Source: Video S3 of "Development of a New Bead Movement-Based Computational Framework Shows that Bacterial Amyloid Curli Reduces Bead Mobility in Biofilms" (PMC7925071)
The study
The authors add 1-µm fluorescent beads to bacterial biofilms, film them in 3D over time by confocal microscopy, and build software to track the beads. They compare Enterococcus faecalis, Salmonella Typhimurium, Escherichia coli and csgBA mutants of the last two, which lack the amyloid fibre curli.

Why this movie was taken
It is one of six biofilm movies. From file order it is probably a wild-type, curli-producing enteric biofilm; whether S. Typhimurium or E. coli is unsure, as the text and figure order disagree. Such biofilms were grown on glass coverslips for 6 to 8 days at 28°C, washed, given beads for 1 min, washed again and sealed on a slide without flow. Green: SYTO 9, staining bacterial DNA (matrix not stained). Red: negatively charged glyoxylate beads. Single panel: tilted 3D rendering in a bounding box with axis ticks. There are 20 frames, each a stack of about 36 to 40 slices 0.5 µm apart, taking about 50 to 60 s, about 18 to 20 min in total. Pixel size at acquisition 0.48 µm.

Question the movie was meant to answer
How, if at all, do the beads and the biofilm move over time, in denser and sparser regions?

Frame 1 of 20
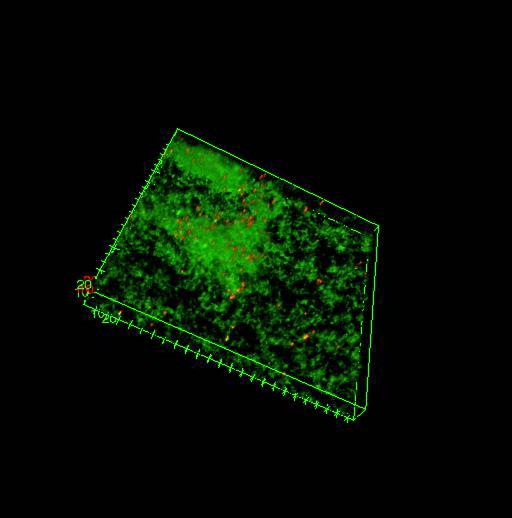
The bacteria have built a mature but uneven community on glass: in some places the SYTO 9-stained cells pack into confluent mounds, one central and one along the far edge, and elsewhere they form a sparse meshwork of small clusters separated by cell-poor gaps. Those gaps need not be empty, because SYTO 9 reports DNA in cells and leaves the matrix unstained. In enteric biofilms grown near 28°C, cells typically secrete curli amyloid, often with cellulose, which ties them to each other and to the surface and makes the community behave as a soft viscoelastic solid. If this is a curli-producing strain, as file order suggests, such a network probably holds the mounds together.

The 1-µm beads, about the size of a bacterium, act as passive probes. A bead bound to matrix should move only as its surroundings move, whereas a free one should diffuse several micrometres between stacks taken about a minute apart. With no flow, any shared drift would have to come from the biofilm, residual fluid motion or the stage.

At this point the beads have lodged mostly on and around the mounds, singly and in small groups, with few in the sparse region. That suggests capture by the dense biofilm after a one-minute exposure and wash, but one frame cannot show whether they are held.

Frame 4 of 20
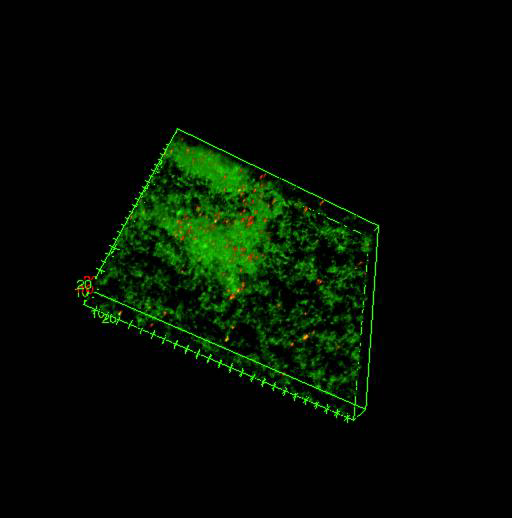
The biofilm holds its beads in place over these roughly three minutes. Beads on the central mound, including the chain at its tip and the cluster at its upper margin, keep the same neighbours and spacing, and the cell clusters and gaps around them keep their outlines. An unbound 1-µm bead in water would wander about 10 µm along each axis in this time, so these beads are captured rather than resting loosely on the surface.

The few beads in the sparse region are equally still, so confluent cells are not required for holding. Unstained matrix, direct adhesion to cells or sticking to the glass could each explain that, and this view cannot separate them. A curli network would fit, but stillness alone does not identify it.

The sparse meshwork already loses SYTO 9 signal, by about a tenth, against about a twentieth in the mounds, while bead brightness holds. The clusters keep their shapes as they dim, so this is more likely dye bleaching or redistribution than cells leaving. There is no visible swelling, flow or dispersal, and any shared bead drift is at most about 0.2 µm, close to the limit of what can be measured here.

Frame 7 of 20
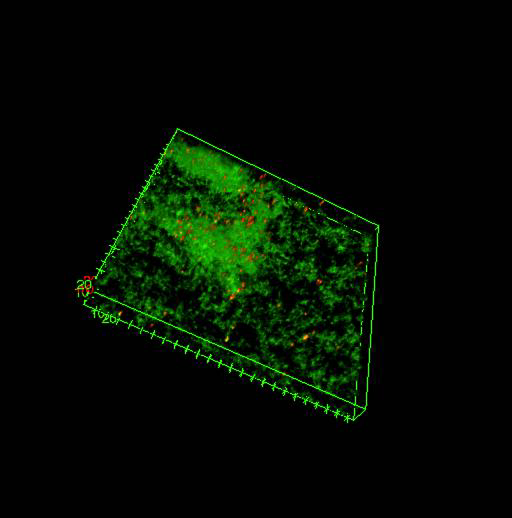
The biofilm still behaves as a fixed scaffold, with no bead visibly hopping, escaping or changing neighbours about six minutes into the recording. The tip chain and the groups along the central mound's upper margin keep their spacing, as do the isolated beads among the sparse clusters. Free diffusion would spread beads further with time, so this longer stillness strengthens the case for binding or caging in both regions. Beads in both regions have, however, begun to shift together, by roughly 0.4 µm since the start, and the cells shift with them. Such a common motion could be slow settling of the whole biofilm, but drift of the stage or focus is at least as likely.

The cell clusters and gaps also persist, so the bacteria are not visibly rearranging or pushing the mounds outward. That fits the slow growth typical of mature biofilms, though a few minutes is too short to show much growth anyway, and minute-long stacks would miss fast swimmers. The SYTO 9 signal keeps falling steadily, to about 85% of its start in the sparse meshwork and about 93% in the mounds. Clusters fade without changing shape, so loss of dye signal explains this better than loss of cells.

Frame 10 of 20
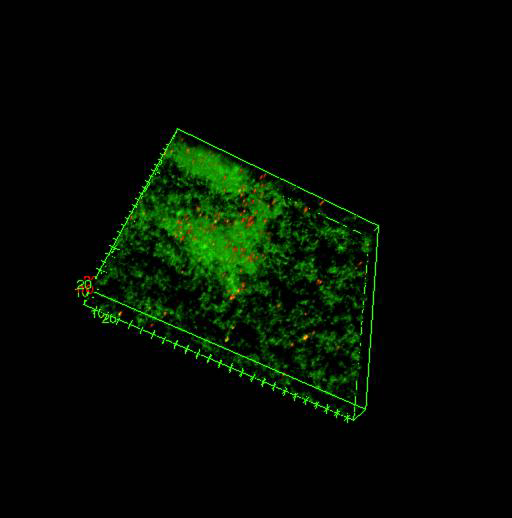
The biofilm keeps its internal arrangement about eight to nine minutes in, while the whole of it creeps very slightly through the field. Beads at the mound's tip and upper margin and those among the sparse clusters keep their neighbours, yet all have moved in the same direction by about 0.6 µm since the start, less than a bead's width. The cells around the isolated beads move by a similar amount, so bead and surroundings stay in register, as expected if both belong to one anchored structure, or if the stage or focus is drifting. SYTO 9 goes on fading in the sparse meshwork, now to about four fifths of its start, faster than in the mounds.

The lack of relative motion says little about how stiff the matrix is. In an elastic gel of only about 1 Pa, thermal motion would shake a 1-µm bead by just tens of nanometres, far below the 0.48-µm pixel, so even a very soft network would look frozen here. The dense and sparse regions could therefore differ in stiffness, perhaps through curli or cellulose content, without showing it. Separating them would need tracking far finer than a pixel or an applied force such as flow.

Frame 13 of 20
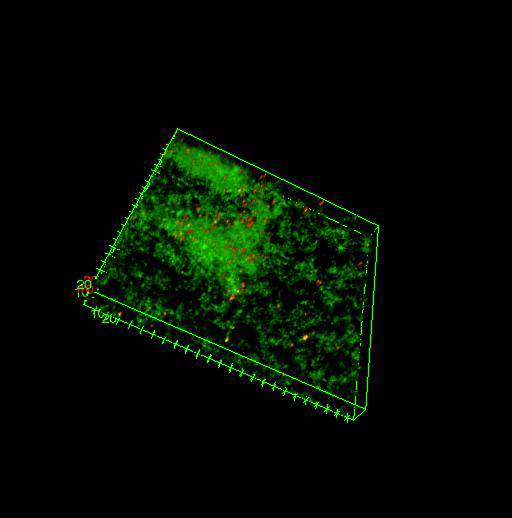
The biofilm continues to hold its beads ten to twelve minutes into the recording: those in both the dense and the sparse regions keep their neighbours, and the mound margins and gaps beside them hold their shape. The slow shared shift has reached roughly 0.7 to 0.9 µm since the start, with no clear difference between dense and sparse regions. SYTO 9 has fallen to about three quarters of its starting signal in the sparse meshwork but only to about nine tenths in the mounds, and the beads have hardly dimmed. That difference could reflect faster bleaching where cells form a thin layer, or a thin basal layer slipping below the imaged depth; cell loss is possible but the clusters keep their outlines.

The continued hold suggests that the attachments either last for minutes or are numerous enough that single bonds can break and re-form without freeing a bead. Like charge evidently does not prevent retention, since the negatively charged beads stay on a community whose bacterial surfaces are usually net negative too. Adhesive matrix fibres or physical caging could both explain this.

The lack of relative creep does not mean that the matrix cannot flow. Other biofilms relax over minutes under load, but here a bead's own weight is negligible and no flow pulls on it, leaving growth or internal stress as the likely drivers, and neither visibly moves beads relative to one another.

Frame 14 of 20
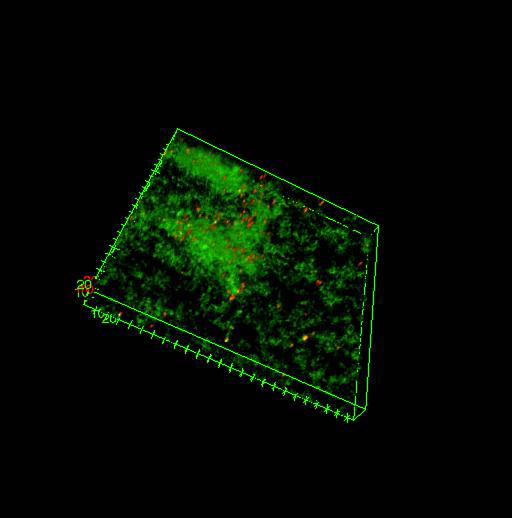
The sparse meshwork dims abruptly in this single minute, losing about an eighth of its remaining SYTO 9 signal, while the mounds lose only about 5 to 7% and the beads none. The fine pattern of the sparse cells also changes more than between any earlier pair of stacks, although clusters and beads keep their places. So sudden and uneven a drop is hard to explain by steady bleaching or by cells detaching without flow. A small change in focus, trimming the thin cell layer from the edge of the imaged depth while the taller mounds remain, is probably the cause. Beads in both regions shift another 0.1 µm or so in the same direction as before, which fits a slight settling of the sample relative to the stack.

A few beads between the two mounds are informative because they sit beside small cell-poor pockets rather than buried among stained cells, yet they keep their neighbours as firmly as the rest. A free bead there would have room to wander several micrometres between stacks, so something must hold it: probably unstained matrix filling the pocket, or a firm attachment to cells on one side. Tight caging by neighbouring cells alone is a less likely explanation for these beads, although the projection could hide cells above or below them, and a bright bead can mask weak SYTO 9 signal around it. Labelling curli or cellulose would be needed to show which material does the holding.

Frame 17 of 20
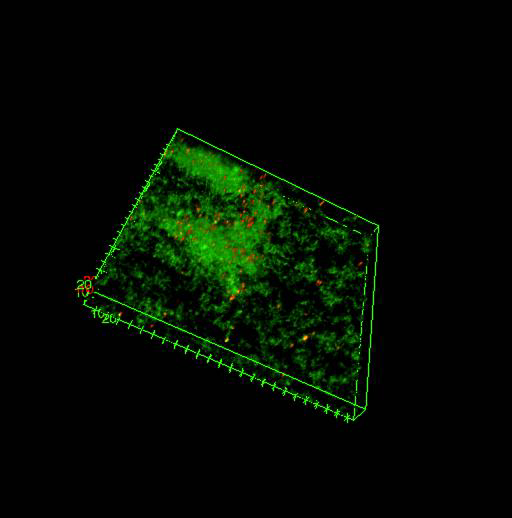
The biofilm keeps its arrangement some 13 to 16 minutes into the recording: beads at the mound's tip and upper margin, between the mounds and among the sparse clusters keep their neighbours. The sudden dimming has stopped, and SYTO 9 regains a few percent in both mounds and meshwork, which bleaching or cell loss would not produce and which fits a small focus change. The shared shift grows only slightly, to about 1.1 µm since the start, or roughly 0.07 µm per minute on average.

The longer record begins to limit growth as well. If every cell in the central mound, which is very roughly 90 to 100 µm across, doubled hourly, as enteric bacteria can when well fed, its volume would rise by nearly a fifth in this time. Even isotropic expansion would then spread the beads apart by about 6%, pushing those at the margin outward by 2 to 3 µm, whereas the spacing of beads across the mound changes by less than about 1%. The cells are therefore probably growing much more slowly, as expected in a week-old community sealed with limited nutrients and oxygen. Anchoring to the glass could instead direct growth upward, which this tilted view would show less clearly.

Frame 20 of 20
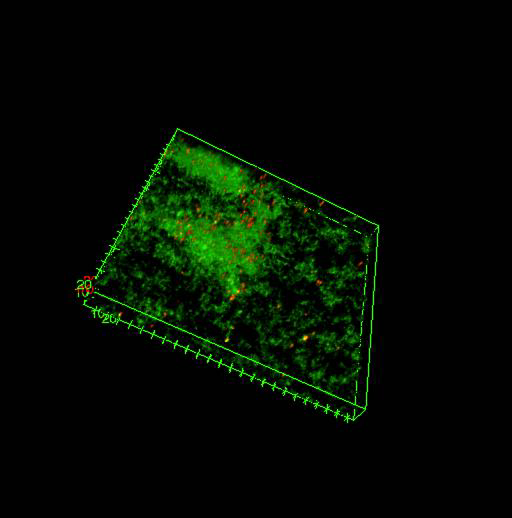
The biofilm ends the roughly 18 to 20 minutes with the same internal arrangement it began with, holding its beads in both dense and sparse regions. The mound-tip chain, the groups between the mounds and the isolated beads keep their neighbours, whereas a free 1-µm bead would by now have wandered about 30 µm along each axis. Beads and cells have together shifted by roughly 1 to 1.3 µm since the start, about a bead's width, by the same amount in both regions. SYTO 9 is now nearly steady, at about two thirds to three quarters of its start in the meshwork and about nine tenths in the mounds.

The regions differ visibly in how many beads they retain, not in how those beads move. Washing selects for this, because loosely held beads were probably removed before filming, so the survivors in the sparse region report its stickiest sites rather than its average. Curli remains a plausible anchor, but only comparison with a csgBA mutant could test that.

The earlier inference of slow growth needs a caveat: SYTO 9 also stains dead cells, and the dye itself can suppress growth, as it did in E. coli (PMC4243816); repeated illumination could add to this.

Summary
The bacteria form a connected, surface-attached community in which dense mounds and a sparser meshwork both hold 1-µm beads. The beads serve as passive reporters: those tied to matrix, cells or glass stay with their neighbours, whereas free ones would wander about 10 µm along each axis within three minutes.

From the start to the end (about 18 to 20 min), the beads at the central mound's tip and margin, between the mounds and among the sparse clusters keep their arrangement. Cell clusters and gaps largely keep their outlines, with no spreading of the central mound (its bead spacing changes by less than about 1%) and no bulk dispersal. Curli could supply the anchoring, but neither curli nor the strain is identified here.

Two slow changes run through the movie. Beads and cells drift together by roughly 1 to 1.3 µm, and SYTO 9 signal falls, by about a tenth in the mounds and by a quarter to a third in the sparse meshwork. The fading is gradual at first, then drops suddenly between frames 13 and 14 and recovers slightly afterwards.

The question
The beads and biofilm barely move, and they move together. The shared shift is about 0.4 µm by frame 7, 0.7 to 0.9 µm by frame 13 and 1 to 1.3 µm by frame 20, slowing a little after frame 14. Beads in dense and sparse regions shift by the same amount within error, and no bead visibly hops, escapes or changes neighbours in either. Such rearrangement would be visible: in two other biofilms from this study (files 2 and 3, strains not confirmed) most beads are in new places from one stack to the next, whereas here about nine in ten are found again. The movie therefore answers clearly that retained beads do not diffuse freely, but only partly how the biofilm moves: slow settling or sliding of the whole community cannot be separated from stage or focus drift. Another mound-forming biofilm (file 5) shows an even larger steady shared shift. Differences between regions of a few tenths of a micrometre would need drift-corrected tracking in the original stacks.

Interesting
Beads gather at the central mound's tip, upper margin and flank and in the zone between mounds, leaving much of its middle bare. Margins may expose stickier matrix, or washing may have trapped beads there. The pattern is fairly clear, its cause uncertain; bead counts against local height, cell density and labelled curli or cellulose would test it.

Some beads stay fixed beside cell-poor pockets. Unstained matrix may fill these pockets, though glass adhesion or hidden cells could also hold the beads. I am moderately confident that something other than close cell packing holds them. Matrix stains, bead depth and csgBA mutants would help separate these explanations.

The sparse meshwork loses much more SYTO 9 signal than the mounds, while most beads keep their brightness. Loosely attached cells may be leaving, but the preserved outlines, the one-minute drop and the partial recovery point rather to bleaching or dye redistribution plus a small focus shift that trims a thin cell layer from the imaged depth. Confidence in a biological cause is low; a genetically encoded label, fewer exposures and deeper stacks would test it.

